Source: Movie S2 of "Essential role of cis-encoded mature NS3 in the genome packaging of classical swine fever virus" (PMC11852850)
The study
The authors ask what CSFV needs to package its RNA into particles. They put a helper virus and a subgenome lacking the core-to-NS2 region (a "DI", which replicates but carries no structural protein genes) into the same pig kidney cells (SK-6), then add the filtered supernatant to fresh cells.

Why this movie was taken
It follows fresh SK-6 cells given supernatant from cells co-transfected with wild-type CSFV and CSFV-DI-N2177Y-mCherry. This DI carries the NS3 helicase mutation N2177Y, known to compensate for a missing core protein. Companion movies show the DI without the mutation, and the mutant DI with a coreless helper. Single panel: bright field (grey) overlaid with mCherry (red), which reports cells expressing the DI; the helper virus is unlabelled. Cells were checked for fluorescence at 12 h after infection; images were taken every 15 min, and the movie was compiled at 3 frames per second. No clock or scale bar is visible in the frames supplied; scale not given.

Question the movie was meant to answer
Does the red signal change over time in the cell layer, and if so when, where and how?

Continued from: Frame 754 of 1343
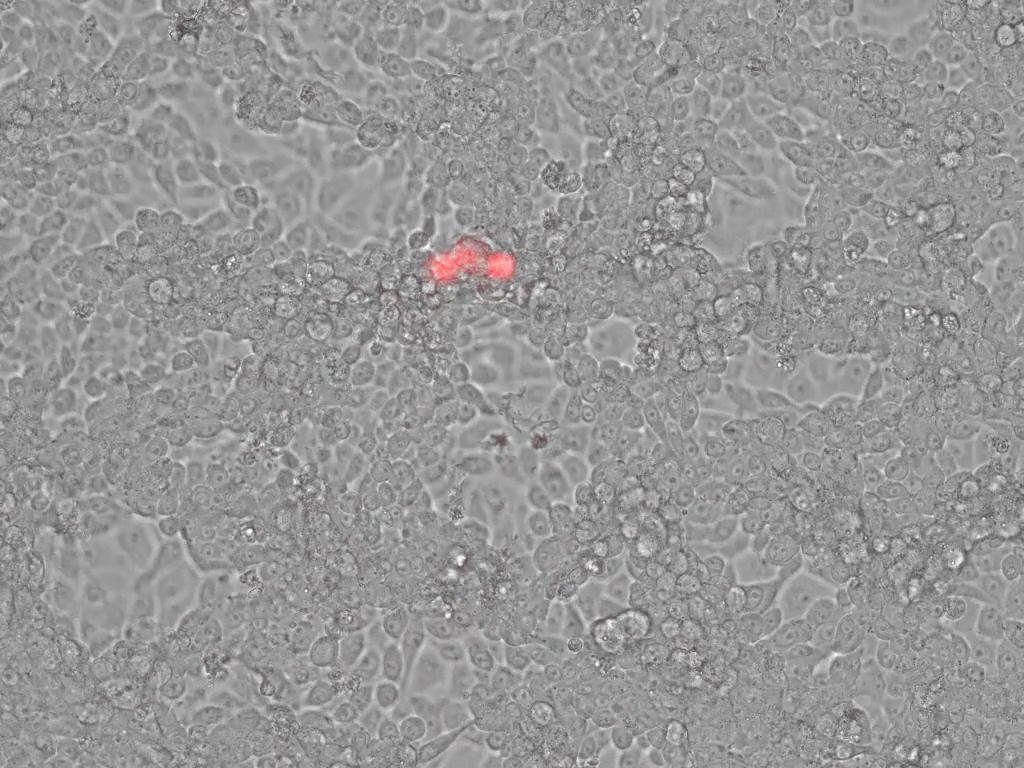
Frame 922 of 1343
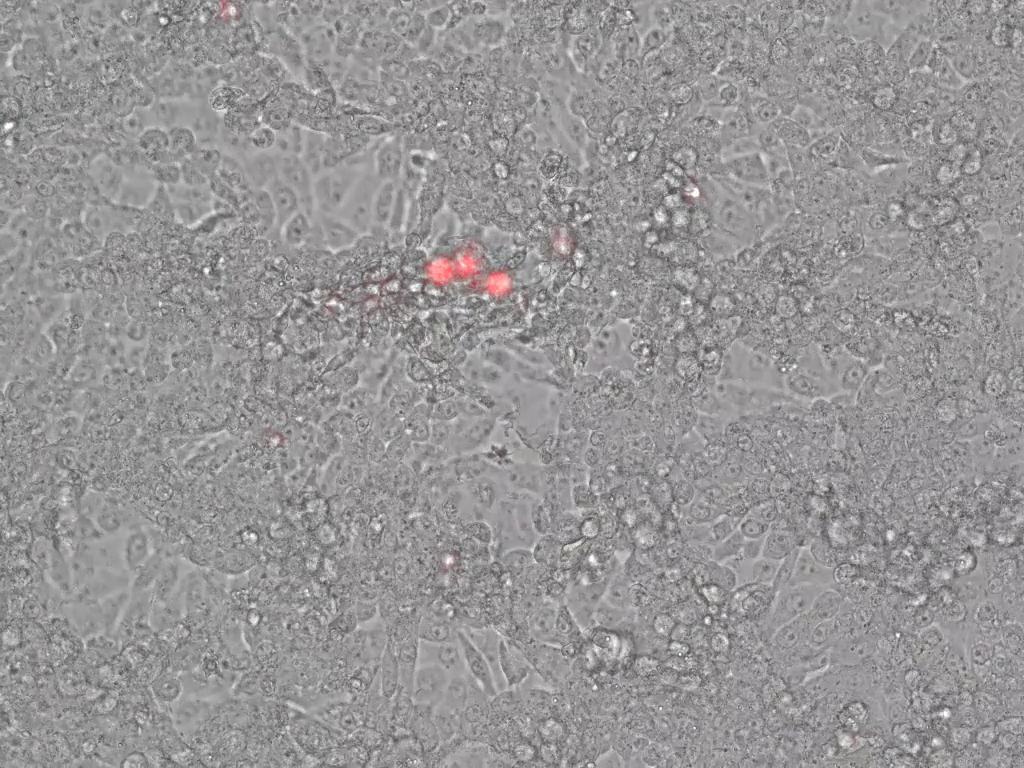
DI-linked fluorescence begins to appear beyond the trio, the first possible sign of spread outside this focus. Beside the trio, a rounded, granular cell gains weak, mottled mCherry late in the interval, while faint streaks develop gradually among the shrunken cells in the band below and to one side. Small faint spots emerge far away too, and some of them, including one at the edge of the field, start as early as the signal next to the trio. A weak, slow start suits new DI translation better than division of a bright cell, and would require particle transfer from a cell that also holds helper, or slow infections from the inoculum. However, most signal lies in rounded or degenerating cells, where autofluorescence or mCherry taken up from damaged cells could look the same.

The trio stays bright and becomes three more compact, separate cells as one outer cell slides downward. The stressed band widens into elongated, refractile and collapsed cells, so local damage is clearly progressing. Its concentration beside the trio strengthens the case for a DI-linked cytopathic effect, though crowding remains possible. The older dark remnants lose their tinge without reviving, which argues further against DI expression there.

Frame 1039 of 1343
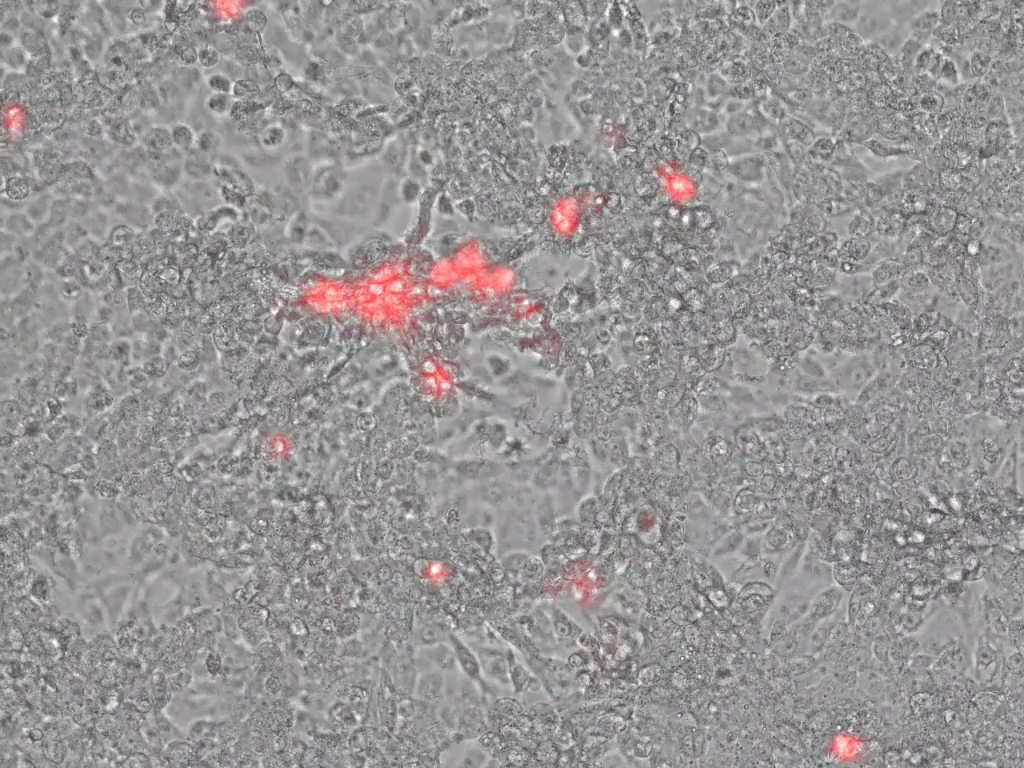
DI infection is now spreading. The stressed band beside the trio turns from faintly streaked to strongly mCherry-positive, gradually at first and then steeply, as the clearly labelled area grows about sevenfold in roughly six hours. The neighbouring rounded cell brightens in place, a star-shaped cluster lights up below, and weaker signal follows on the trio's other side. These cells brighten many-fold while the trio gains only modestly, which fits new DI RNA copying and translation and makes autofluorescence or uptake of leaked reporter unlikely.

The distant faint spots I treated as doubtful mostly brighten too, so they were probably early DI expression. Several of them, including cells at the field's edges, brighten slightly ahead of the band rather than after it, so infection is not simply moving outward from the trio. Particles released into the medium could have reached far cells as well as neighbours, although slow infections from the inoculum remain possible. Helper co-infection, though unseen, would have to supply the structural proteins.

Many newly labelled cells are shrunken, clumped or drawn into radiating strands. DI expression in the already damaged band strengthens the case for DI-linked cytopathic effect, perhaps beginning before reporter was detectable.

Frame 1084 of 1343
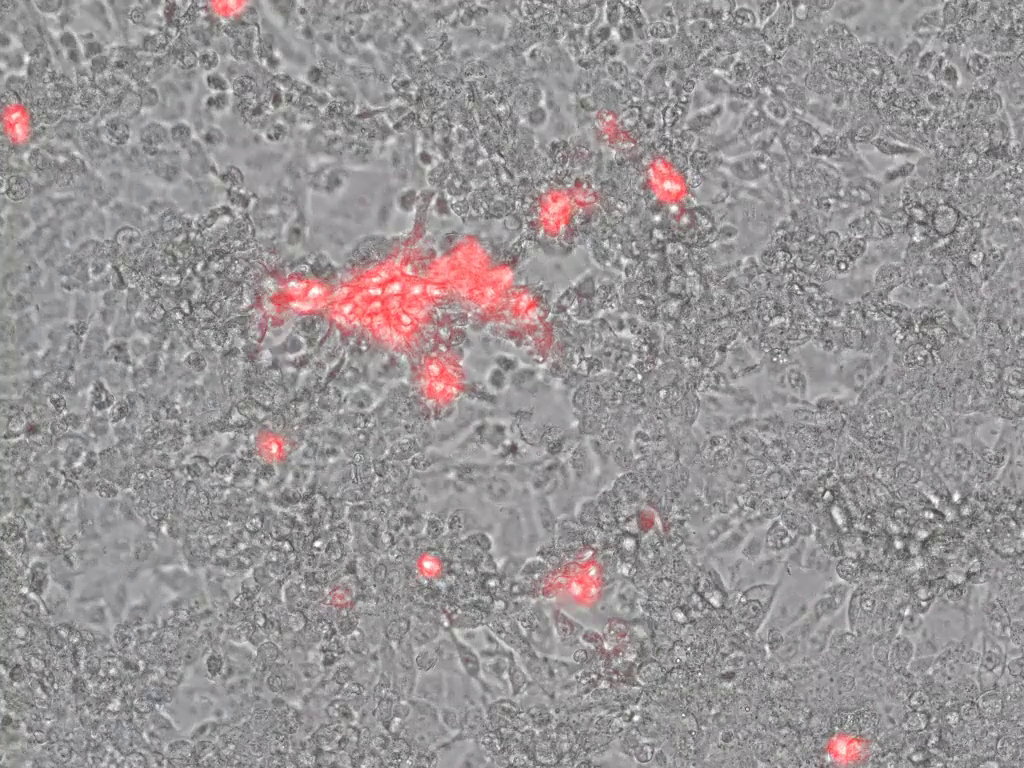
DI expression intensifies and extends outward at the edges of existing foci, roughly doubling the clearly labelled area within about two and a half hours. The bright band and the original trio merge into one continuous mCherry-positive mass as cells between them gain signal. Weaker mCherry then builds along its radiating strands and in shrunken cells at its far ends, while the star-shaped cluster below fills in. This steady rise fits newly infected cells accumulating DI RNA and reporter, with local spread presumably depending on helper-supplied particles.

Distant foci also mature. The weak cluster below the clearing strengthens, strands beside it become faintly labelled, and a new dim spot appears in the layer, consistent with infection at staggered times.

Labelled cells remain crowded, rounded or stringy, supporting local cytopathology, yet the mass persists without wholesale loss of mCherry. Flat cells in the adjoining clearings stay dark. They may not yet express DI, or prior helper infection may block its entry or replication: in other work, SK-6 cells already carrying CSFV excluded over 99% of a superinfecting mCherry-labelled CSFV (PMC11680174).

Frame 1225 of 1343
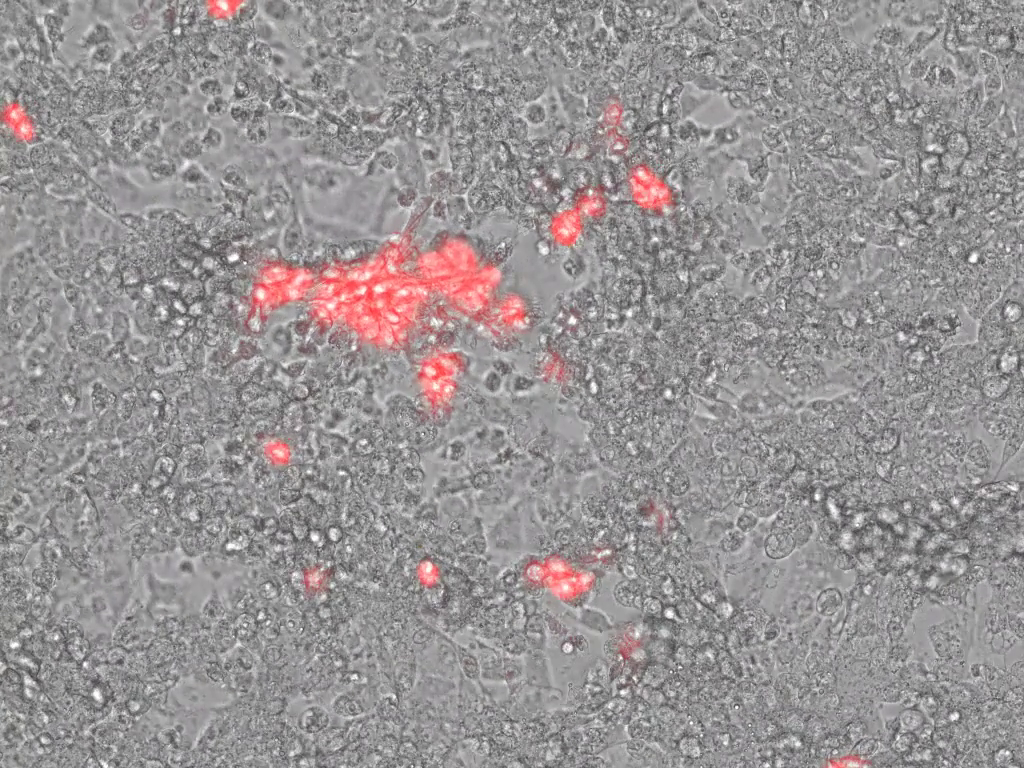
DI spread slows to a near standstill: the mCherry-positive foci persist and remodel, but no strong new focus appears. The few gains are faint. A dim cell below and to the left of the clearing brightens moderately, and the weakly labelled strands near the lower cluster draw into a compact patch, consistent with late, slow DI expression. Another dim cell nearby stretches and does not brighten, so weak signal does not always progress to strong expression.

The large mass stays bright but contracts at its edges. Its weak outer tail separates as an isolated faint patch, the star-shaped cluster narrows, and a clearing opens alongside, probably as damaged cells retract and lose adhesion. Other foci resolve into rounded cells, although the last step coincides with a focus change. Labelled cells retain mCherry, so wholesale lysis is not evident.

Unlabelled neighbours remain plentiful. Helper-induced superinfection exclusion, or too few cells making both helper proteins and DI RNA, could be limiting spread.

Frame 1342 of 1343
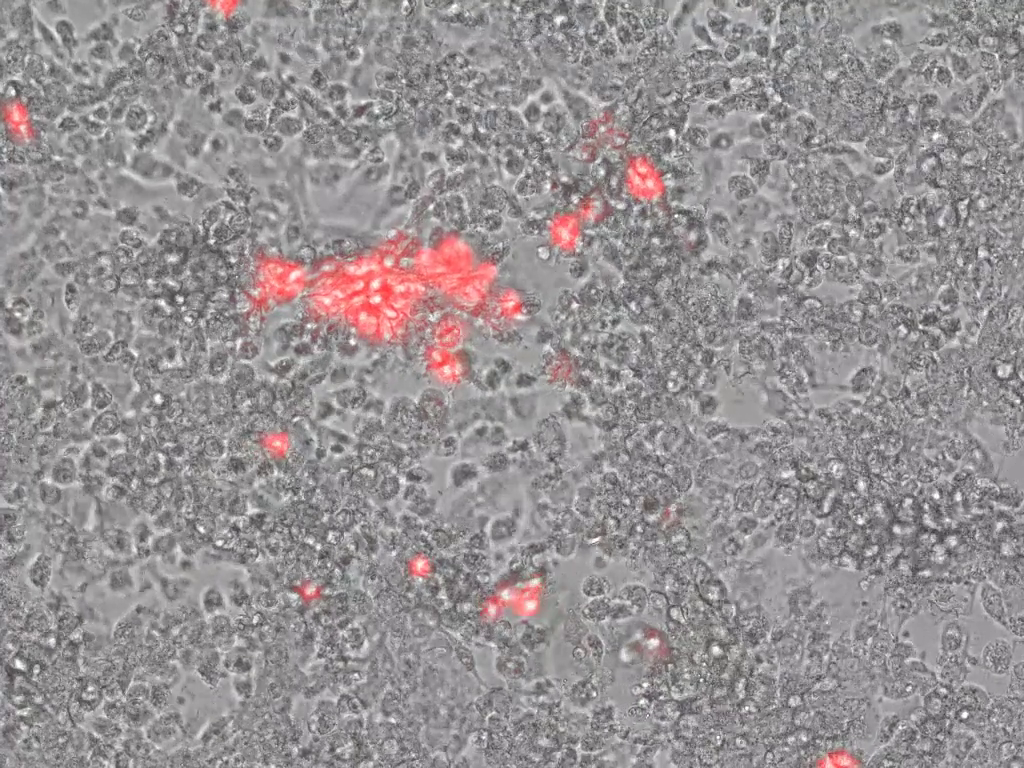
DI spread has reached a plateau: the existing mCherry-positive foci persist, but no convincing new one appears, and the infected cells mainly retract. The large mass tightens slightly and its upper strand fades. The star-shaped cluster below draws up toward the mass and resolves into two rounded cells. Near the widening clearing, the lower cluster slowly loses its strands, then shifts sideways and compacts late, while a weakly labelled cell beyond it shrinks and becomes refractile. These changes suggest continuing loss of adhesion and probably death of some DI-expressing cells, though unlabelled cells also retract. One dim cell to the left becomes smaller and brighter, perhaps by concentrating reporter rather than making more.

Overall, a long lag, a steep multifocal rise and a plateau fit at least one round of helper-dependent DI transmission, without takeover of the layer. Unlabelled cells may be refractory through helper exclusion. This movie alone cannot show that N2177Y is required, nor whether the helper's core protein is needed.

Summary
The DI RNA replicates and drives mCherry expression, but it lacks the core-to-NS2 genes, so it depends on unlabelled helper virus for particle proteins. The file repeats each image over four to five frames; its 289 distinct images at 15 min span about 72 h. DI expression began in two touching cells. A third, pressed against them, brightened from dim to nearly equal between about 7 and 14 h (frames 142 to 256), probably new DI expression rather than division. The trio stayed bright while SK-6 cells filled the layer and piled into ridges. Cells below it rounded and degenerated by frame 754 (40 h). Faint mCherry appeared there and at distant sites by frame 922 (49 h), then rose steeply by frame 1039 (56 h). The central mass merged by frame 1084 (58 h). Labelled area peaked near 60 h, then fell by about an eighth to frame 1342 (72 h) as cells contracted. Helper-packaged DI spreading to new cells fits this pattern, but most cells stayed dark.

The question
Yes, the mCherry signal changes, and the movie clearly shows when, where and how. It stays in one small focus of two, then three cells through frames 1, 352 and 562, emerges faintly elsewhere around frame 922, and by frame 1039 occupies a large mass beside the trio plus several separate foci. It intensifies through 1084, then plateaus at about 4% of the field. The movie only partly explains the cause. New cells brightening from dim signal support DI transmission, and distant foci suggest particles in the medium; slow original infections remain possible. In the companion movies, DI without N2177Y plus wild-type helper covered nearly a fifth of its field by about 35 to 50 h and broke up the layer, while mutant DI with coreless helper first lit up clearly at about 37 h and peaked below 2%. N2177Y therefore was not needed for spread with wild-type helper, but single fields with unknown doses cannot rank efficiency or show what core contributes.

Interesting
1. Separate foci brighten within about five hours of one another after a lag of two days, and several distant ones reach half brightness (52 to 53 h) no later than the band beside the trio (53 to 54 h). A shared trigger, such as released particles or culture-wide stress raising DI replication, explains this better than steady cell-to-cell spread. Confidence is high for the timing, low for the cause. Titrate DI and helper in the supernatant over time, and add neutralising E2 antibody during the lag.

2. Cells beside the trio degenerate before they show clear mCherry, then become the brightest new area. In the coreless-helper movie, too, a clump of rounded cells forms hours before it lights up. DI replication may damage cells before reporter is detectable, or stressed cells may be more permissive. Late retraction of dark cells there shows that not all damage is DI-linked. Confidence is moderate for the order, low for the cause. Combine a live caspase reporter with RNA FISH for DI and helper, including DI-only controls.

3. Most cells, including flat neighbours, stay dark at the plateau. Prior helper infection may exclude DI, as SK-6 cells carrying CSFV exclude a second CSFV in other work (PMC11680174), or packaged DI may be scarce. The far wider spread in the companion with wild-type helper shows that such a helper does not always prevent it. Confidence is high for restricted labelling, low for exclusion. Stain for E2, which the DI cannot encode, and challenge dark cells with a differently tagged DI.

